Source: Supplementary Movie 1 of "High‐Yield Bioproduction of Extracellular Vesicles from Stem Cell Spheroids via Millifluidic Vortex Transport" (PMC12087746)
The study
The authors grow spheroids of immortalised human mesenchymal stem cells (hMSCs) in agarose microwells, pump them repeatedly through a cross-slot chip (two opposing inlets and two opposing outlets meeting at a junction; square channels 1.2 mm wide), and test what the flow does to the cells and to their release of extracellular vesicles.

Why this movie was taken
It records spheroid transport before trajectories are tracked. Dark spots carried along are spheroids; no fluorescent marker is described. Top row: inlet channel; bottom row: outlet channel. The seven columns are Reynolds numbers 52, 104, 139, 174, 208, 313 and 417 (flow rates 7.5, 15, 20, 25, 30, 45 and 60 mL per min). High-speed camera, 6400 to 9600 images per second depending on flow rate, 2.5X objective with large depth of field, so positions are seen as a 2D projection. The printed clock runs from 0 to about 81 ms. The caption gives a 1 mm scale bar.

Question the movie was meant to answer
How do spheroids move in the inlet and outlet channels, and does this depend on the Reynolds number?

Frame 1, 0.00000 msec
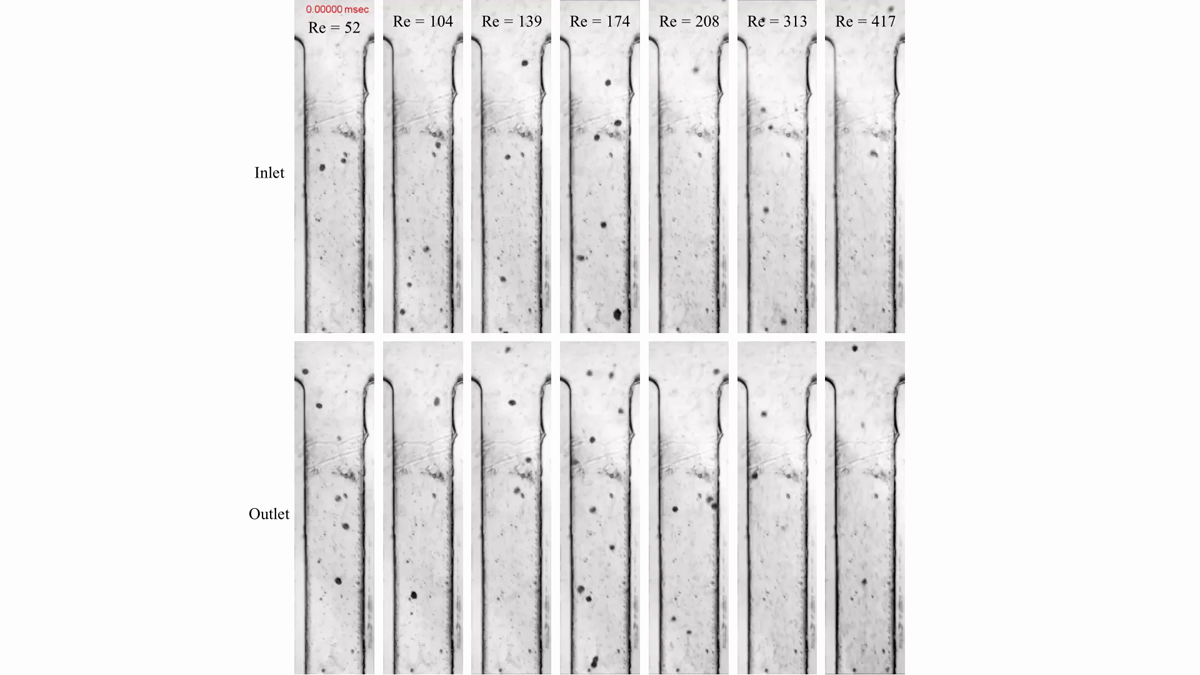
The system is a suspension of hMSC spheroids, each a ball of stem cells held together by cell-cell adhesions and the matrix they secrete, being pumped through a cross-slot junction. Two opposing streams normally meet there, slow down, and turn into the two outlets, so a spheroid meets wall shear in the channels and stretching near the junction. In other work, mechanical load on MSCs alters cytoskeletal tension, calcium entry and membrane trafficking, which is why flow might change vesicle release. The path each spheroid takes sets its dose: near a wall it is sheared more, and inertia can push particles of this size across streamlines. The movie asks whether such paths change with Reynolds number and differ before and after the junction.

At time zero, the spheroids are scattered along and across both channels, with no obvious shared lane. They look compact and rounded, roughly 100 to 200 µm judged against the 1.2 mm channel. A few larger, irregular bodies at Re 174 are probably touching or fused spheroids. Sharp and blurred outlines suggest different depths. Small specks repeated in every column belong to the chip. Spheroid numbers vary by panel, probably by chance of sampling, and one frame cannot reveal speed or trajectory.

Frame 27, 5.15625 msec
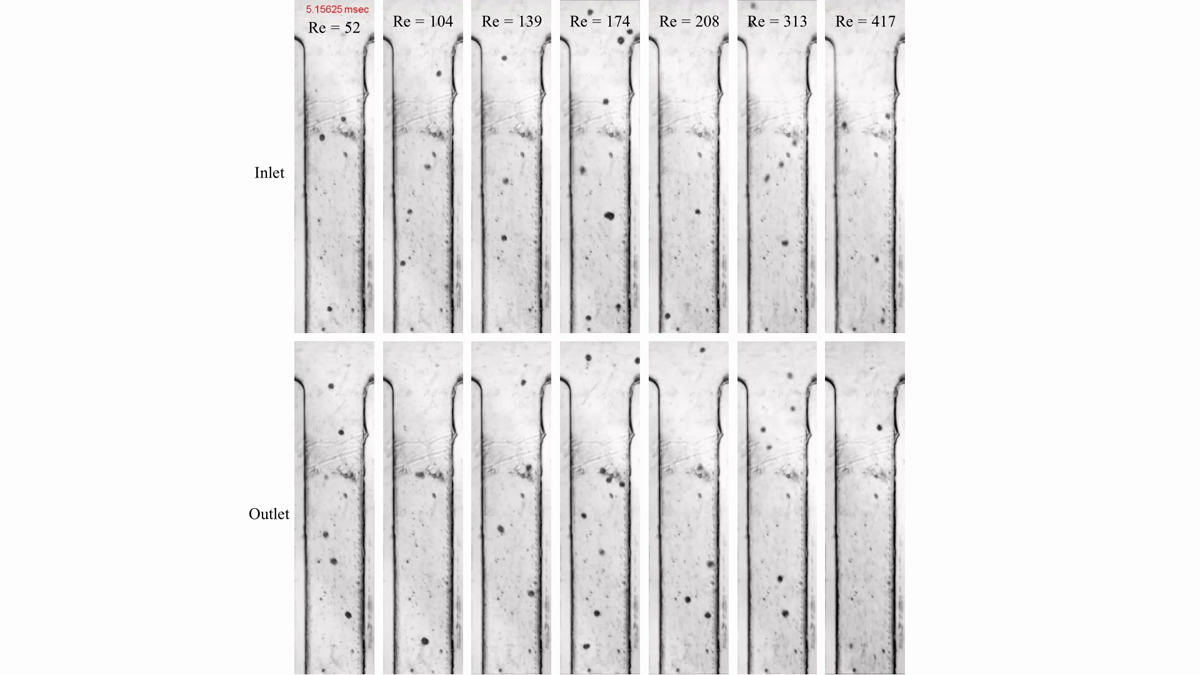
The spheroids are carried passively by the fluid, toward the junction in the inlets and away from it in the outlets, and the two journeys already differ. Inlet spheroids keep straight lanes at Re 52 and 104. At Re 104, one beside the wall advances about 1 mm in 5 ms while one near mid-channel covers about 1.7 mm, as expected when wall friction slows the outer fluid and shears the cells there most. At Re 174 to 313 some inlet lanes already slant: the large Re 174 body drifts about 0.15 mm sideways over 2 mm, and a Re 313 spheroid about 0.2 mm, so a weak cross-current probably exists before the junction.

Outlet spheroids move sideways far more, in opposite directions at Re 52 and 104. At Re 139 and 208 single spheroids swing across and turn back within 5 ms. Such reversals suggest a swirl about the outlet axis, as simulated in cross-slots [PMC10372015], which would alternate wall and core exposure.

The large Re 174 body changes orientation but stays whole, probably tumbling in shear with its cell-cell adhesions holding. Transport is faster at higher Re.

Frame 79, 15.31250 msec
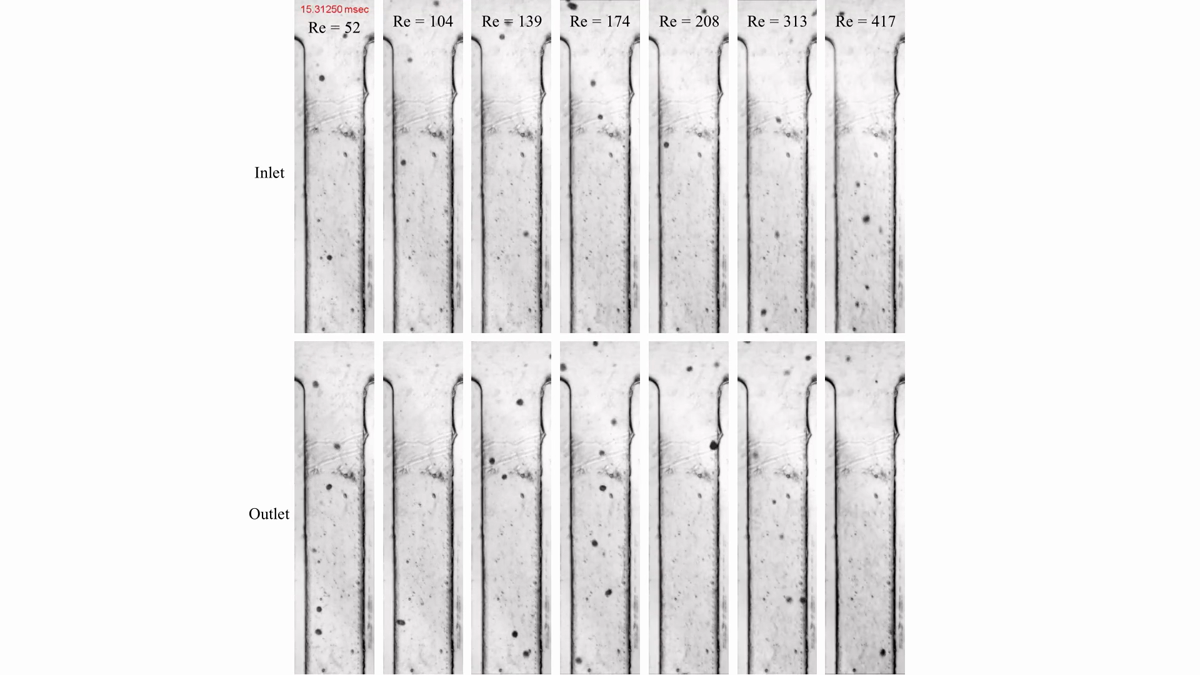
The flow stirs spheroids strongly beyond the junction, while inlet lanes are orderly but not always straight. Inlet spheroids beside the wall hold their lateral position for 10 ms at both Re 104 and Re 208, advancing about 2 and 3.6 mm, so their cells probably stay in the same high-shear layer until the junction.

Away from the wall, the large Re 174 inlet body instead slides steadily across the channel, from near one side to inside the midline (0.44 mm over 4.9 mm since it appeared), well before the mouth, and it is still whole. A smaller Re 174 spheroid and one at Re 208 drift the same way by 0.3 mm or more. That steady slant is probably a weak secondary flow in the inlet; inertial migration toward a preferred layer is another possibility.

Outlet spheroids keep crossing the channel. At Re 52 one swings about 0.4 mm to one side, then turns back while others drift oppositely, so the swirl is present at the lowest flow. At Re 208 a large body enters from one corner of the mouth and crosses about 1 mm to the opposite side wall within 3 ms. Its cells would exchange core and wall shear within milliseconds, without visible break-up.

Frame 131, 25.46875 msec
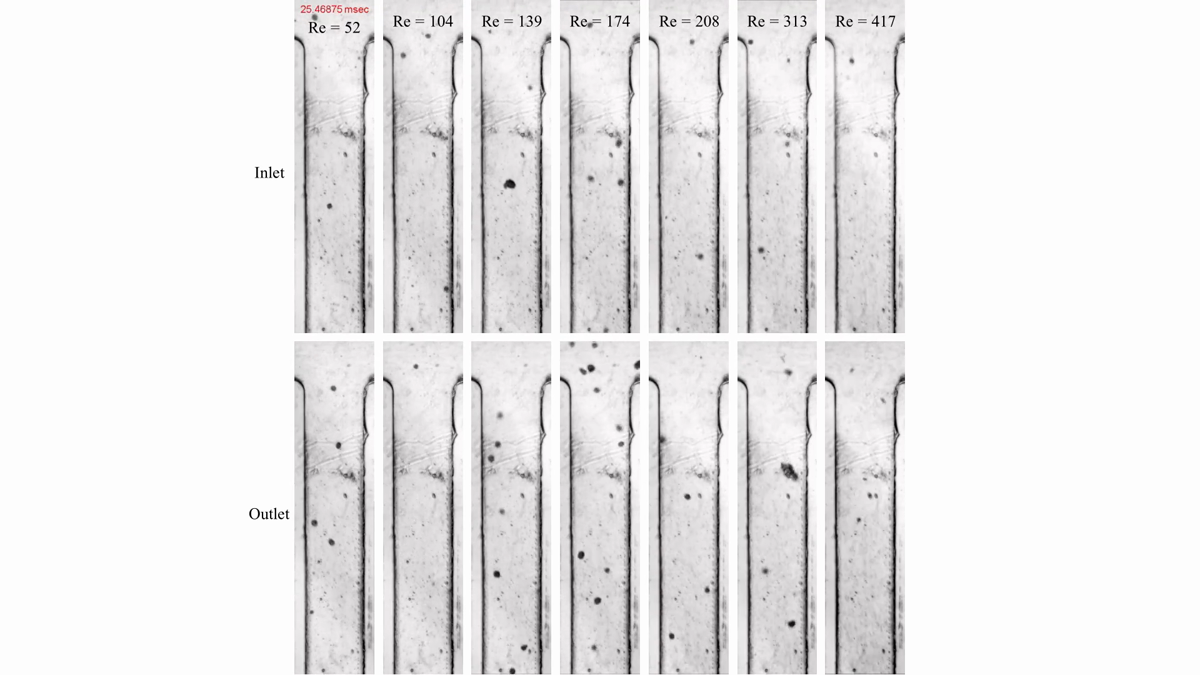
The outlet swirl is turning spheroids around the channel, so wall shear reaches them in pulses. At Re 208 the large body that reached one side wall leaves it, crosses about 0.9 mm toward the opposite wall within roughly 7 ms, then begins to drift back as it travels downstream. That reversal supports a helical path over simple curved entry.

Inlet lanes remain far calmer. At Re 139 a newly arrived, lobed body, probably fused spheroids, changes orientation while drifting only about 0.1 mm sideways. At Re 174 three spheroids advance about 3 mm, two of them drifting 0.1 to 0.2 mm. The third, on the far side, lags at a similar distance from its side wall, probably because it lies nearer the floor or ceiling. Projected wall distance alone therefore cannot give shear dose.

At Re 313 a ragged body about 0.3 mm across enters the outlet. It alternates between a broad, jagged face and a thin edge, so it is a flat plate turning over rather than a ball. It may be a sheet of cells and matrix, or non-cell debris. A separate rounder body just ahead overlaps it by the end, and no break-up is seen.

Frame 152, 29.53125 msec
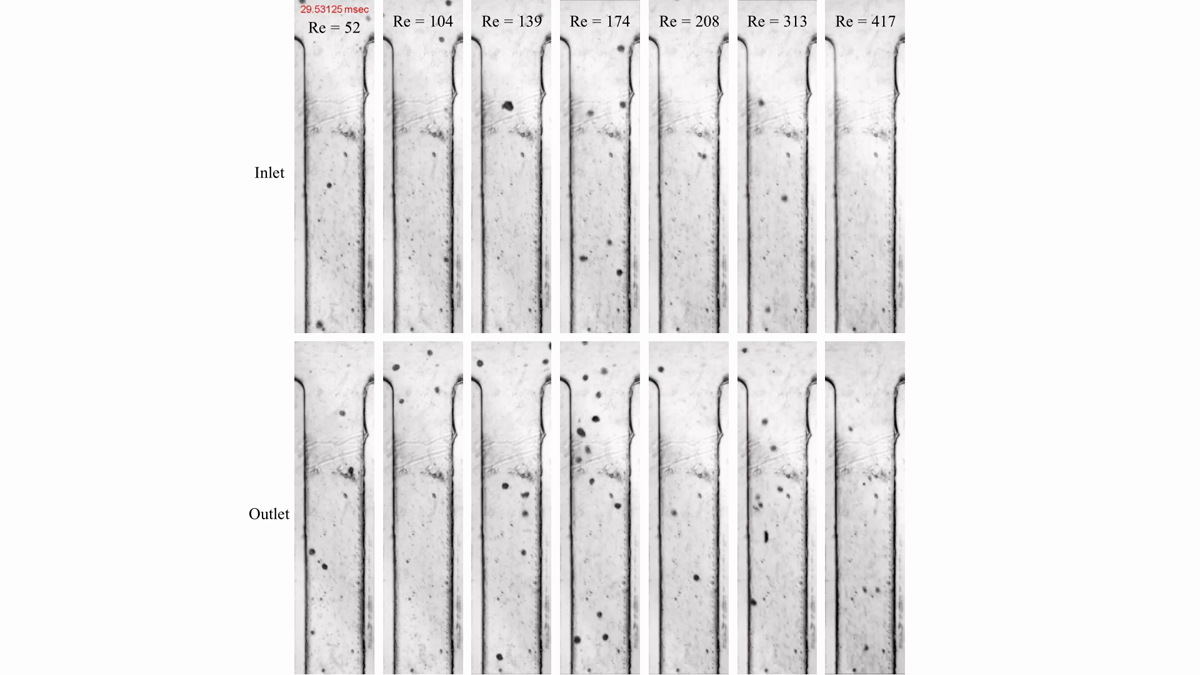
The outlet vortex rolls spheroids around the channel, and Re 139 now shows it clearly. Three neighbours that started on one side swing toward the other by 0.7 to 1 mm within a few milliseconds. The two farther upstream then turn back while the one farthest downstream is still crossing, so they are at different phases of the same kind of turn. Cells following such paths probably meet rising and falling shear.

Inlet spheroids are steadier even at Re 313: one near the side wall covers about 3 mm without visible lateral drift, while another nearer mid-channel drifts about 0.1 mm over a similar distance. The lobed Re 139 body nears the channel mouth whole.

At Re 313 the rounder body that overlapped the ragged plate runs ahead about twice as fast. It was already separate just before the overlap, so the two probably passed at different depths rather than coming apart. The plate keeps alternating between broad and narrow outlines, turning over several times without losing visible area. It is slower than its neighbour, perhaps because it lies nearer the floor or ceiling.

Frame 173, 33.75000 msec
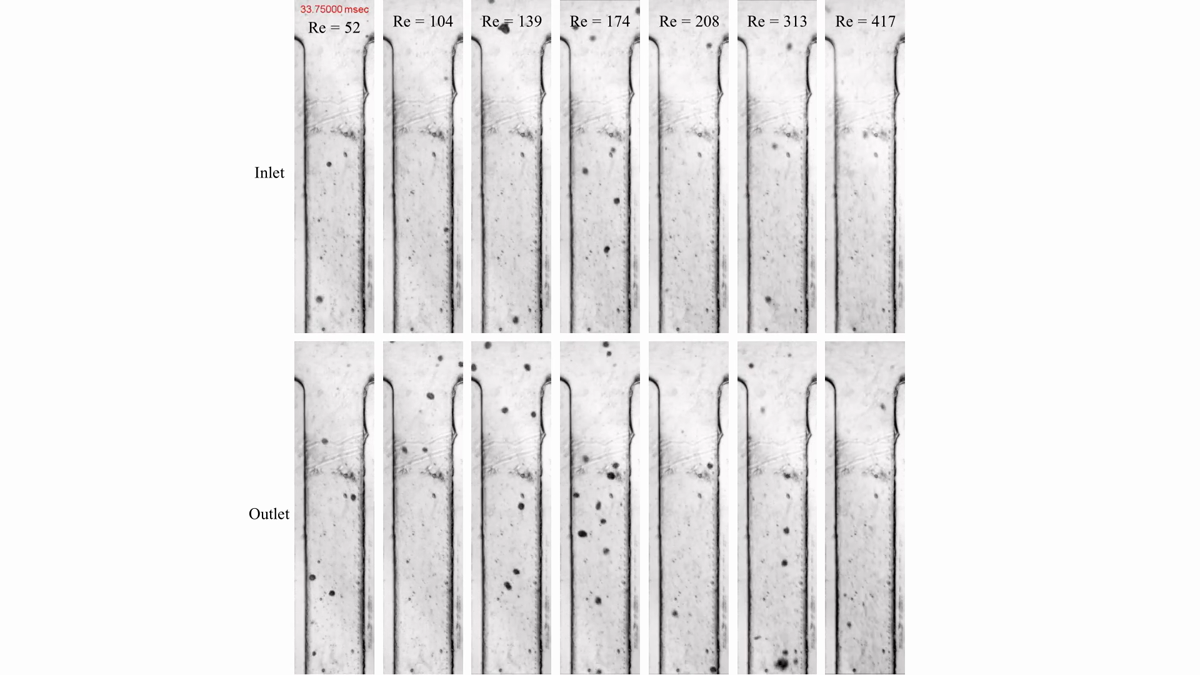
The outlet vortex keeps carrying spheroids between core and wall. At Re 208 a spheroid enters past one corner of the mouth, crosses the whole channel within about 2.5 ms, slows several-fold beside the far side wall, then regains speed as it drifts back inward. Its cells therefore probably receive a brief pulse of wall shear; a graze of the wall is also possible.

At Re 313 the ragged outlet plate goes on tumbling, showing its jagged face, then its thin edge, then a face of similar size again. Smaller round and elongated bodies enter from upstream, catch up and overlap it for about a millisecond, which briefly makes a branched outline. They were apart from it beforehand and the plate does not visibly shrink, so this is probably passing at different depths, not a cluster opening or a spheroid breaking. Some small bodies could still be pieces shed earlier, out of view.

Inlet spheroids hold their lanes at Re 52 and 104. At Re 174 three drift 0.06 to 0.08 mm over about 2 mm, not all the same way. The lobed Re 139 body leaves the inlet channel apparently whole.

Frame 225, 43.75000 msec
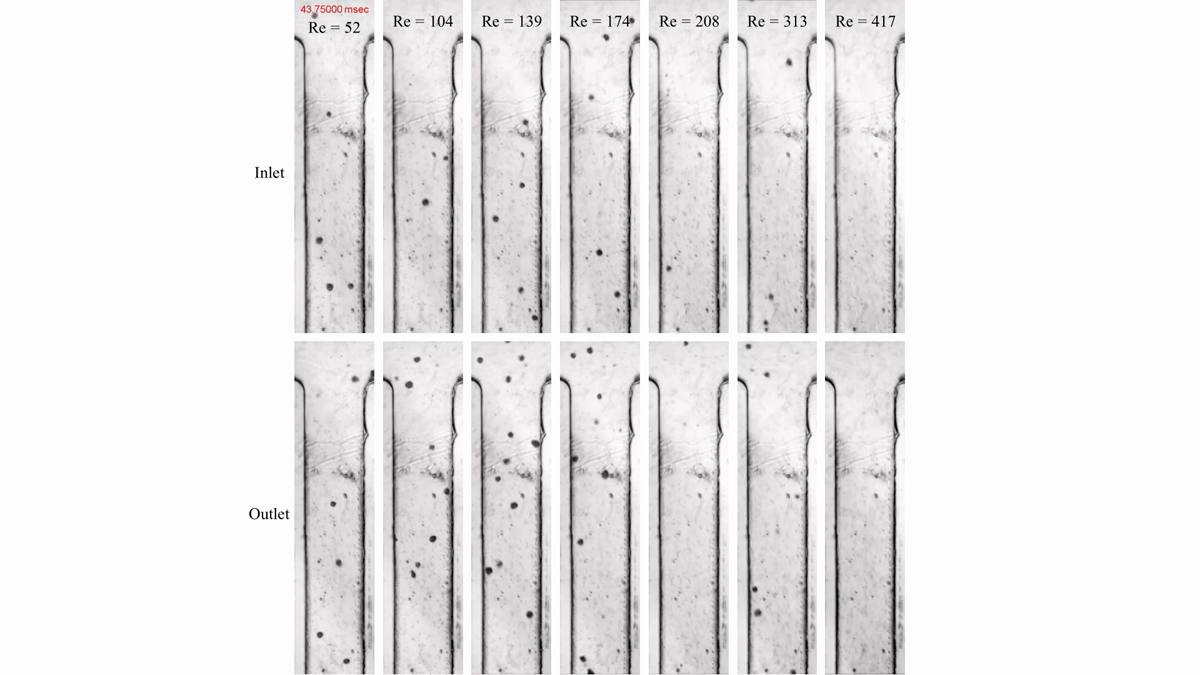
The outlet vortex carries spheroids through full sideways swings across a wide range of flows. At Re 104 one leaves mid-channel, crosses about half a millimetre toward a side wall, then returns within 10 ms while travelling nearly 3 mm downstream. At Re 208 another makes a wider round trip in about 7 ms over 4 mm. The path length per turn is thus broadly similar, suggesting that swirl speeds up roughly with flow, so cells probably meet wall shear in stronger, more frequent pulses. Two paths are only a hint.

Re 417 has few spheroids, but one shows that the swirl persists there. It crosses about 0.8 mm to a side wall and swings back most of the way within about 4 ms, over 2.5 mm. Its outline is sharp on the way out and blurred on the way back, as expected if it returns at a different depth, so the path is probably a helix.

Inlet spheroids at Re 52 still hold their lanes, with two advancing about 1 mm without visible drift. Just beyond the inlet mouth the lobed Re 139 body slows to about half its channel speed as it meets the junction flow, then leaves view whole within 2 ms, so any stretching of its cells there goes unseen.

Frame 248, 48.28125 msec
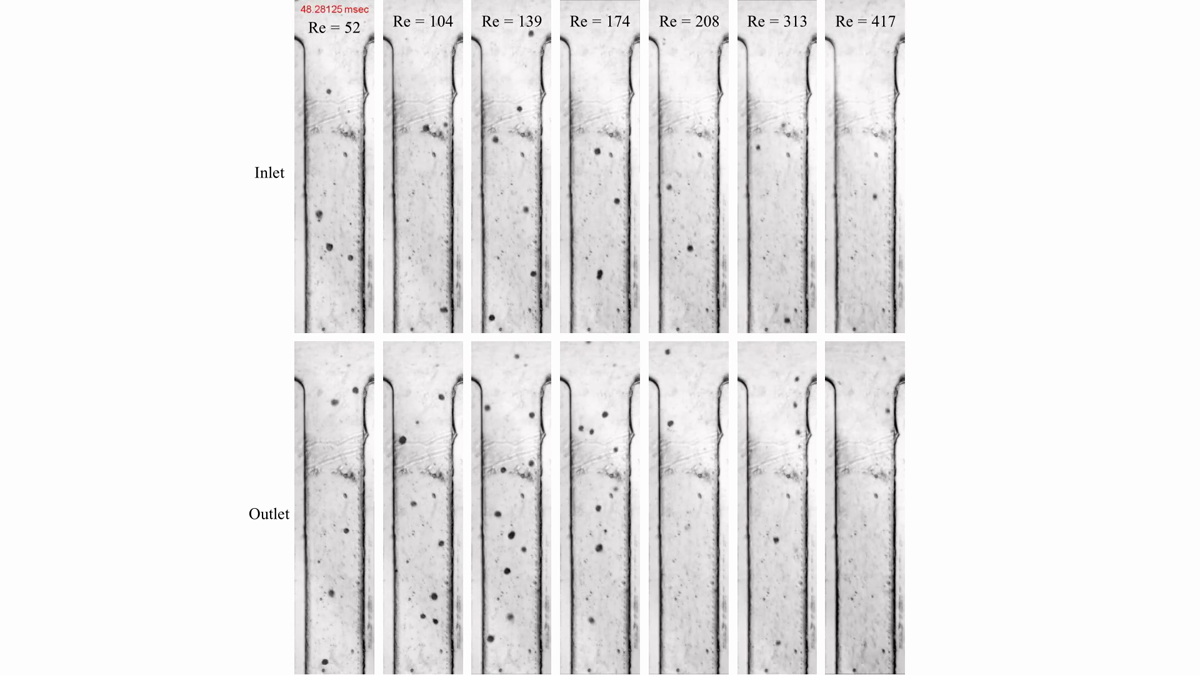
The inlet carries spheroids in nearly parallel lanes at most flows, and depth probably sets how fast each one travels. At Re 174 a trailing spheroid closes a gap of about 0.4 mm on its leader within roughly 2 ms, until the two look like one elongated body with no sideways shift. The follower is probably in faster fluid at another depth, but contact is possible, and cells would need far longer than this to adhere and fuse. Some irregular bodies I read as fused could therefore be overlaps, though those that stayed whole over long paths are probably joined.

At Re 417 one inlet spheroid covers about 2 mm in 2 ms with hardly any drift. At Re 313, however, two inlet spheroids slide in opposite directions by about 0.15 mm over 3 to 4 mm, so lane-keeping is not complete at high flow.

In the outlet, the swirl brings spheroids together and parts them. At Re 139 one leaves the side wall, briefly overlaps a neighbour and moves about half a millimetre inward. At Re 313 another crosses a similar distance in about 3 ms, so cross-channel transport persists there.

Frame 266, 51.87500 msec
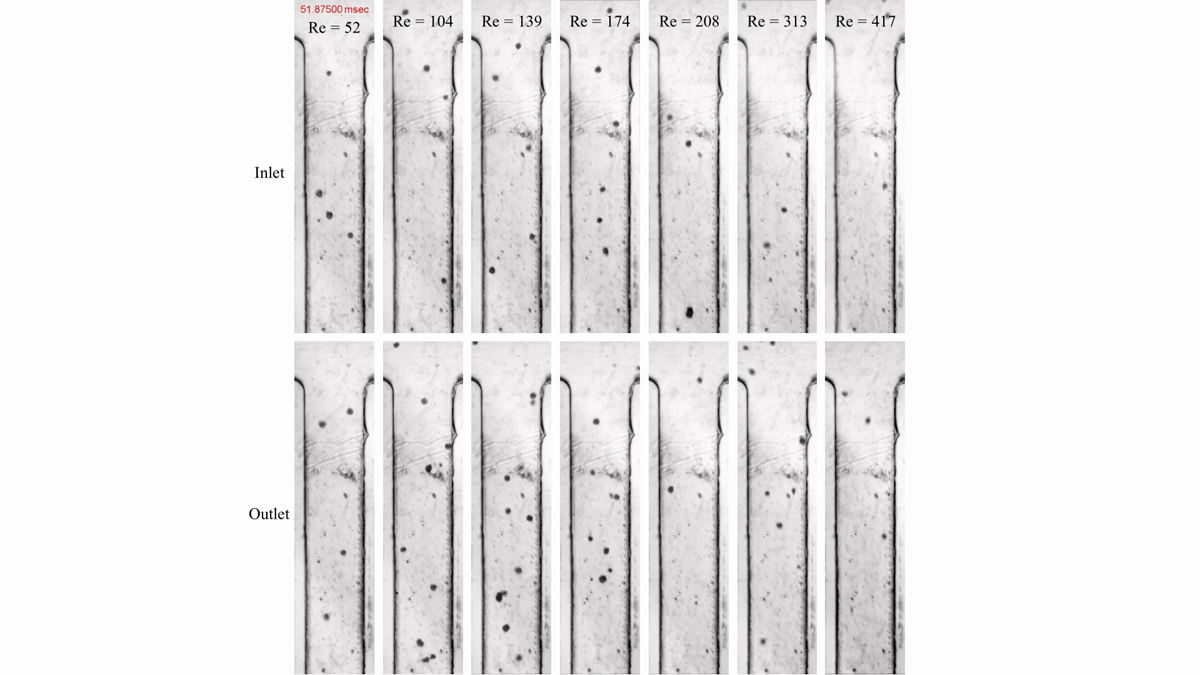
The outlet swirl already turns spheroids at the channel mouth, which supports the junction as its source. At Re 208 one spheroid crosses about 0.9 mm sideways while advancing only about 0.4 mm in 3 ms, then starts back. It overshoots the midline from its own inlet side, so momentum from the incoming stream may add to rotation. Its cells probably remain in the junction's stretching flow longer than fast channel transit would suggest.

In the Re 174 inlet, the elongated body separates into two spheroids about 0.6 mm apart, in the same lateral lane. The follower has probably overtaken the leader at another depth, so the brief union was overlap, with no sign of adhesion or fusion. At Re 208 a large inlet body newly appears, perhaps several joined spheroids, but the same caution applies.

At Re 417 one outlet spheroid runs beside the side wall for about 2 mm. It slows by about half where it is closest, then speeds up and begins to move inward. The swirl therefore returns it too, after a longer spell of wall shear than neighbours that cross quickly, so shear doses probably differ between them.

